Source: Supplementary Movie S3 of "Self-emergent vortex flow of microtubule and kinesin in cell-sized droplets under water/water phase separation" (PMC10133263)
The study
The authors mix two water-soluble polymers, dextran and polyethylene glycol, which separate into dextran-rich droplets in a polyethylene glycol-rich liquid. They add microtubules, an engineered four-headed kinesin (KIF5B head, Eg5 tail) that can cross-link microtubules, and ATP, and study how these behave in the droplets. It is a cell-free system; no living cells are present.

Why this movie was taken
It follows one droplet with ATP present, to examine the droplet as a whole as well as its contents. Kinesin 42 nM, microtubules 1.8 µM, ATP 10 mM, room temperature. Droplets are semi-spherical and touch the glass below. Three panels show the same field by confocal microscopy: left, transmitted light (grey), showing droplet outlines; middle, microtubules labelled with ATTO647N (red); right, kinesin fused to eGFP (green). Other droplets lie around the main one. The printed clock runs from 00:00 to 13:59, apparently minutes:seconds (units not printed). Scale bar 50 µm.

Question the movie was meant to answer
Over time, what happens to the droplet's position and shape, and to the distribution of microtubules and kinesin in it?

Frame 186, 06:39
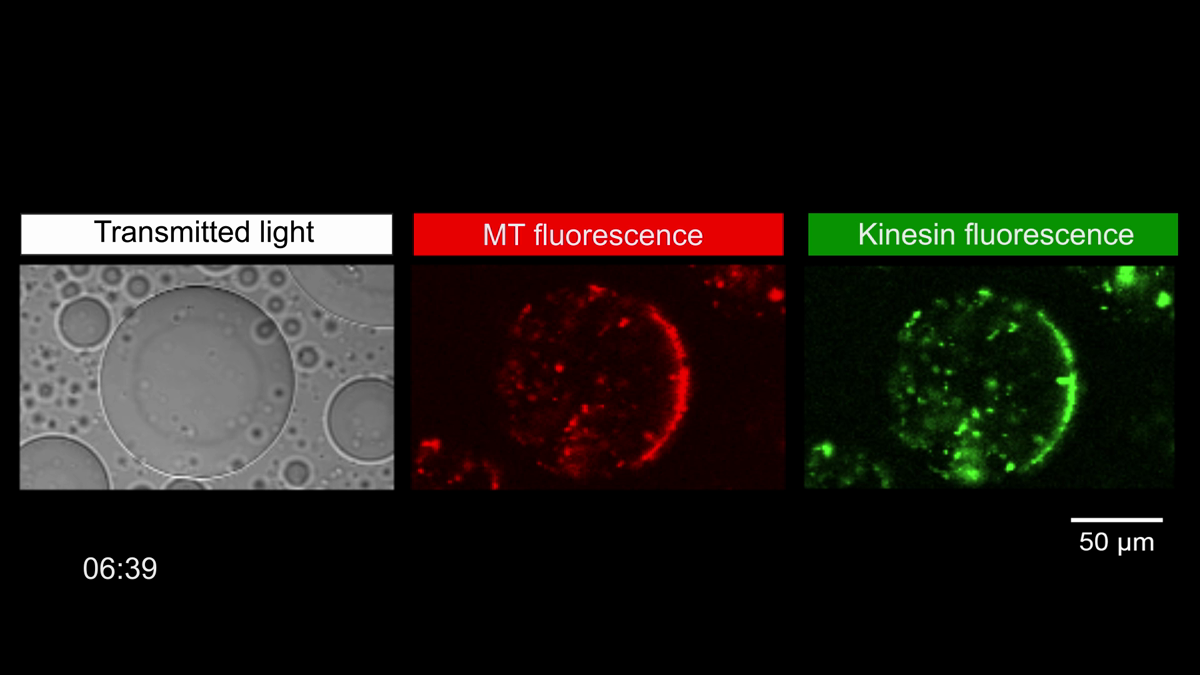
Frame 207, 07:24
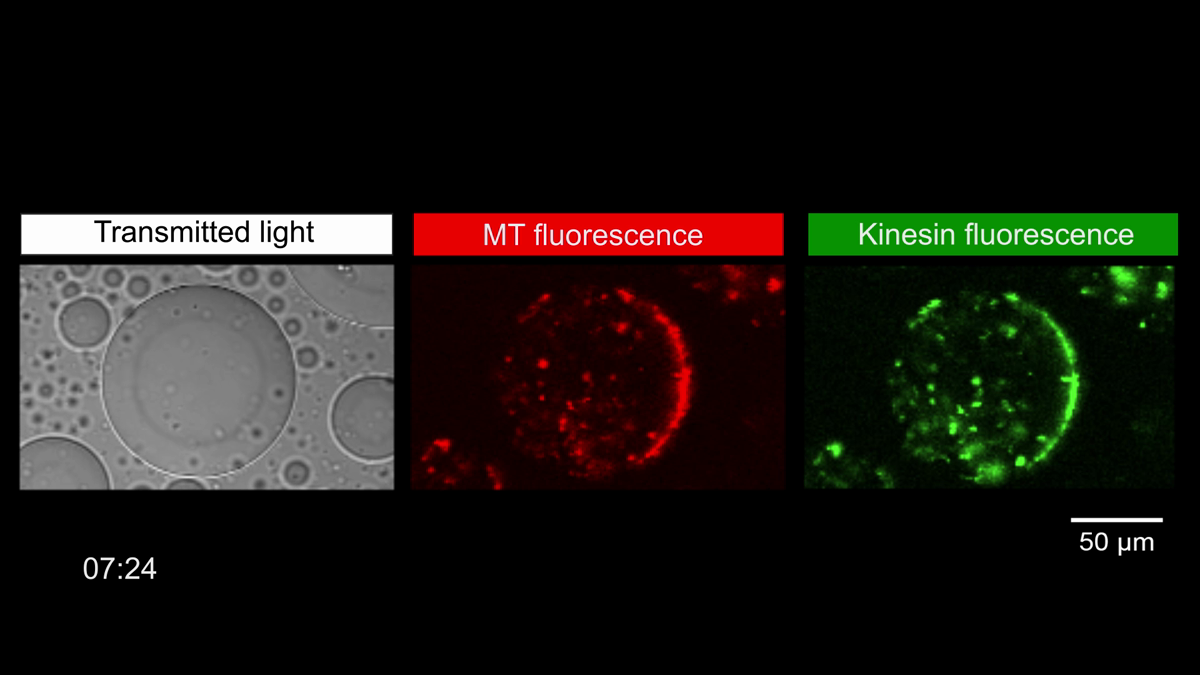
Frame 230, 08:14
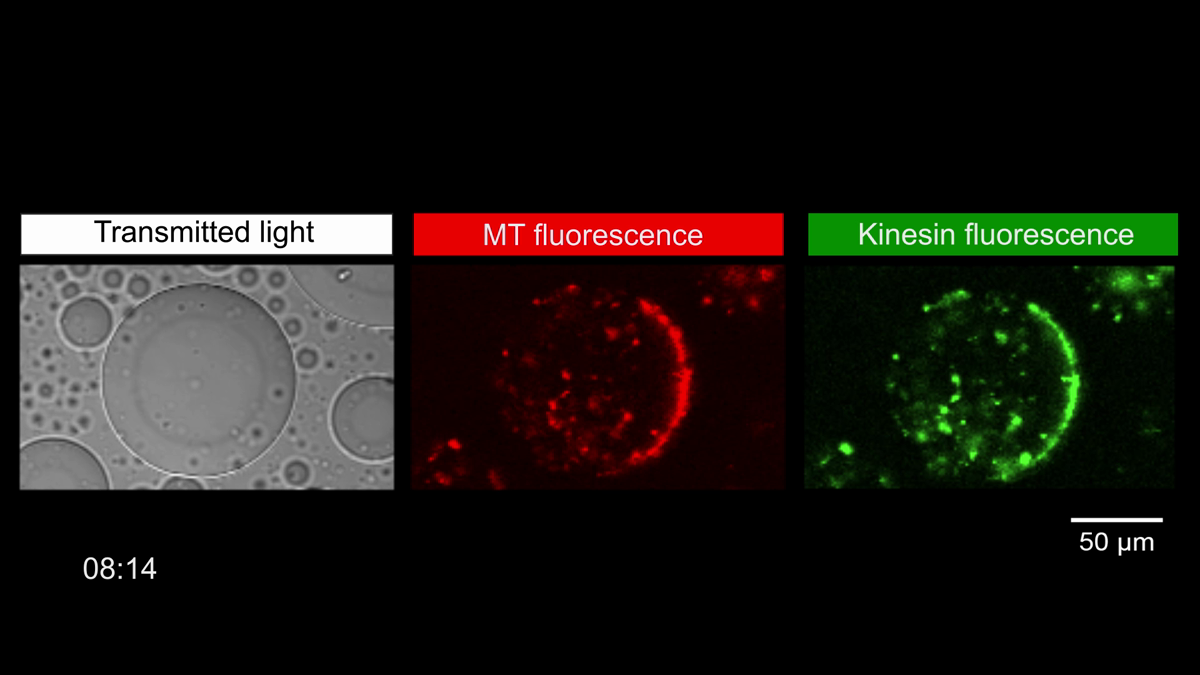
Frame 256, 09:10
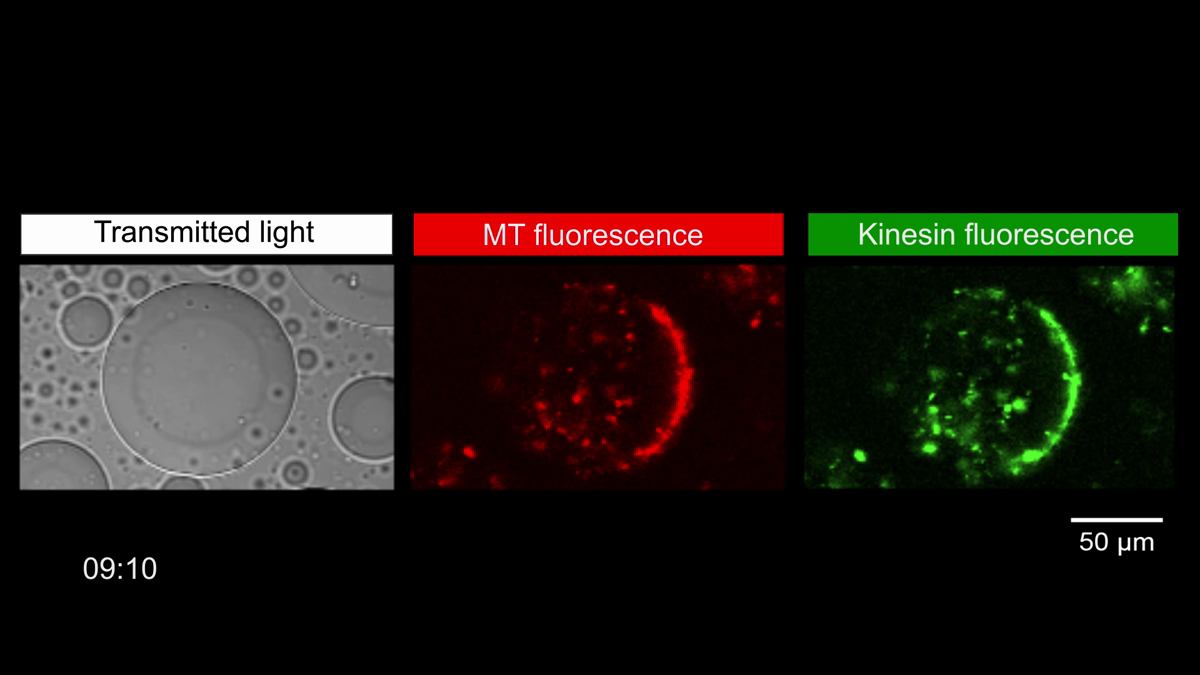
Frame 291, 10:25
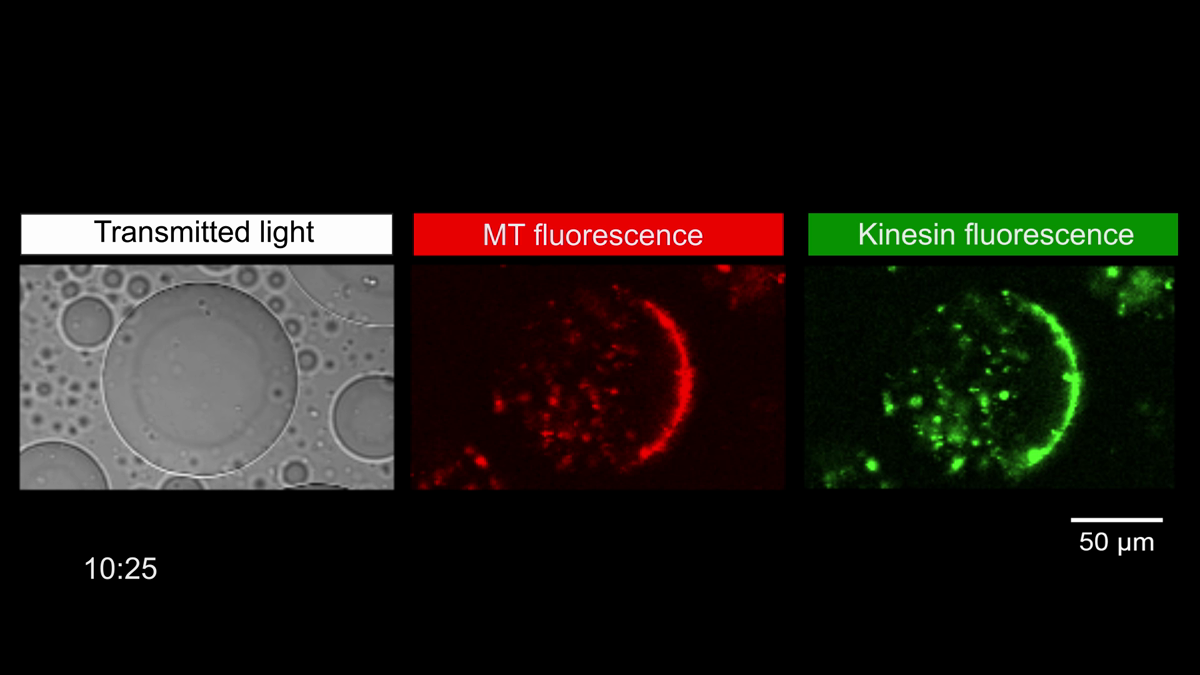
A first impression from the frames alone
A third droplet appears to collect clumps on the same-facing side and hold them there. Frames: from about 06:39 to 11:11, bright kinesin and microtubule clumps in this droplet advance along its visible edge in the same direction as rim clumps in the main droplet, by very roughly 25–30 µm. They then remain nearly stationary at the side facing the same way as the main cap until the end. The notes compare mainly the main droplet with the large upper neighbour. Inference: if several droplets polarise in the same direction, the axis is set by something they share (outer stream, composition, evaporation or temperature gradient, chamber tilt) and not by spontaneous symmetry breaking in each. Motors could still amplify it.

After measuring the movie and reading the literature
Neighbouring motor-driven droplets polarise in the same direction
In a neighbouring droplet cut by the edge of view, one bright motor-filament clump slid round the rim and slowed on roughly the side where the main droplet has its cap; the paper already says that neighbouring droplets synchronise their flow directions, and its other vortex movies show this in whole droplets.

What sets the direction of these droplets is untested: no movie rotates the chamber, omits motors or omits ATP. In this movie the lower-left droplet's sink lies outside the field. What can be seen is narrower than the finding claims.

One bright clump of kinesin and microtubules slides clockwise on the upper rim, turning from 106° to 28° in the droplet's own frame at 100-140 nm/s, then slowing to 40 and 15 nm/s. It covers 29 µm between frames 186 and 312, as the first reader estimated. Main-droplet clumps slow in the same way at the edges of the cap, and the slowing precedes contact with the field edge at about frame 354-366. So arrival near a sink is the likely reading, though the last stretch is clipped. It is 1 clump, not several; earlier material passes on out of view; and the droplet itself travels about 8 µm downward, not along the main droplet's axis. Optical flow finds rightward motion in 3 of 3 partly visible neighbours.

Whole droplets in other movies carry the general point. Late in S1, flow in 5 of 5 scored droplets points within 38° of image right (R=0.92); in S2, 4 of 4 within 44° (R=0.93), one of them not above its error. Rim brightness gives R=0.93-0.99, depending on circle fitting. In S4, 8 droplets with static asters show no common direction (R=0.17-0.30). Alignment grows from scatter only in S2; S1 is already aligned in its first 40 frames, at -35°, and then turns.

The source paper states that neighbouring vortices synchronise. A referee noted the conflict with spontaneous symmetry breaking, and the authors proposed coupling through the outer phase but had too little data to claim it. Elsewhere the paper uses uncorrelated directions to exclude drift. Fig. 3c, digitised, shows no net direction over 11 droplets (R=0.27) but strongly similar neighbours (cosine 0.85, p=0.0004).

The inference of a shared external cue is only partly supported. Left- and right-pointing groups in Fig. 3c, and a left-facing cap in Fig. 4b, speak against one uniform vector. A cue that varies in space and coupling between droplets both remain. The axis is near image horizontal in 4 of 4 measured fields, which hints at a laboratory cue, but this was noticed afterwards and image orientation is unknown. The main idea is already in print; the addition here is measurement.

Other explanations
1) Field-edge clipping or focus loss as the sole cause of parking. For: contact from about frame 354-366. Against: earlier slowing, steady area to frame 354. 10%. 2) Passive drift of contents. Against: left background under 0.4 µm versus 29 µm; in S1, S2 and the main droplet the core flows opposite to the rim, which drift does not give. 3%. Outer stream biasing direction is not excluded. 3) One uniform vector across the whole field. Against: Fig. 3c has 4 of 11 droplets pointing left and 6 of 11 right; Fig. 4b at 0.9 µM MT has a left-facing cap by eye. 10%. 4) Droplet-droplet coupling, the authors' suggestion. For: Fig. 3c nearest-neighbour cosine 0.85, permutation p=0.0004, 11 droplets. Against: does not predict similar axes in separate fields. 40%. 5) Independent random symmetry breaking in each droplet. Against: the S1 and S2 R values and Fig. 3c. Under 5%.

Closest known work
PMC10133263 (the source; opened): nearest. Same system, neighbour synchronisation and rim transport to a cap stated. What is left as new is small: numbers for one edge droplet, flow directions in 3 partial neighbours, an R value for S1 and S2, and the similar image axis. PMC7349012 (opened in passages): directed rim motion of actomyosin clusters in water-in-oil droplets; alignment between droplets not mentioned in the passages seen. PMC7173961 (opened in passages): actomyosin extract droplets polarise in random directions and the authors say a cue could bias them; differs in the random direction. PMC5015911 (abstract only): simulated active droplets with spontaneous symmetry breaking.

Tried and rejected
My earlier statement that alignment develops with time fails in S1: flow directions are already aligned in frames 1-40 (R=0.95, mean -35°, n=5) and then turn toward 0°; only S2 goes from scattered (R=0.49) to aligned (R=0.93, n=4). So build-up is supported in 1 of 2 movies, and the authors' 'initially random' is not what S1's first frames show. Rim-brightness dipoles are sensitive to circle placement: in early S4, circles placed on late droplets gave false amplitudes up to 0.38, as large as most late S1 values (0.15-0.45); S1 therefore rests on the flow test. Automatic fits shrank where the rim is dark. Uniform polar order in Fig. 3c: not found; outward pattern only moderate (cosine 0.53, p=0.012), arrows digitised by hand. The right-hand background box moved up to 1.3 µm near the main droplet and is not a clean drift reference. Backward clump tracking before about frame 140 followed faint background and was not used.

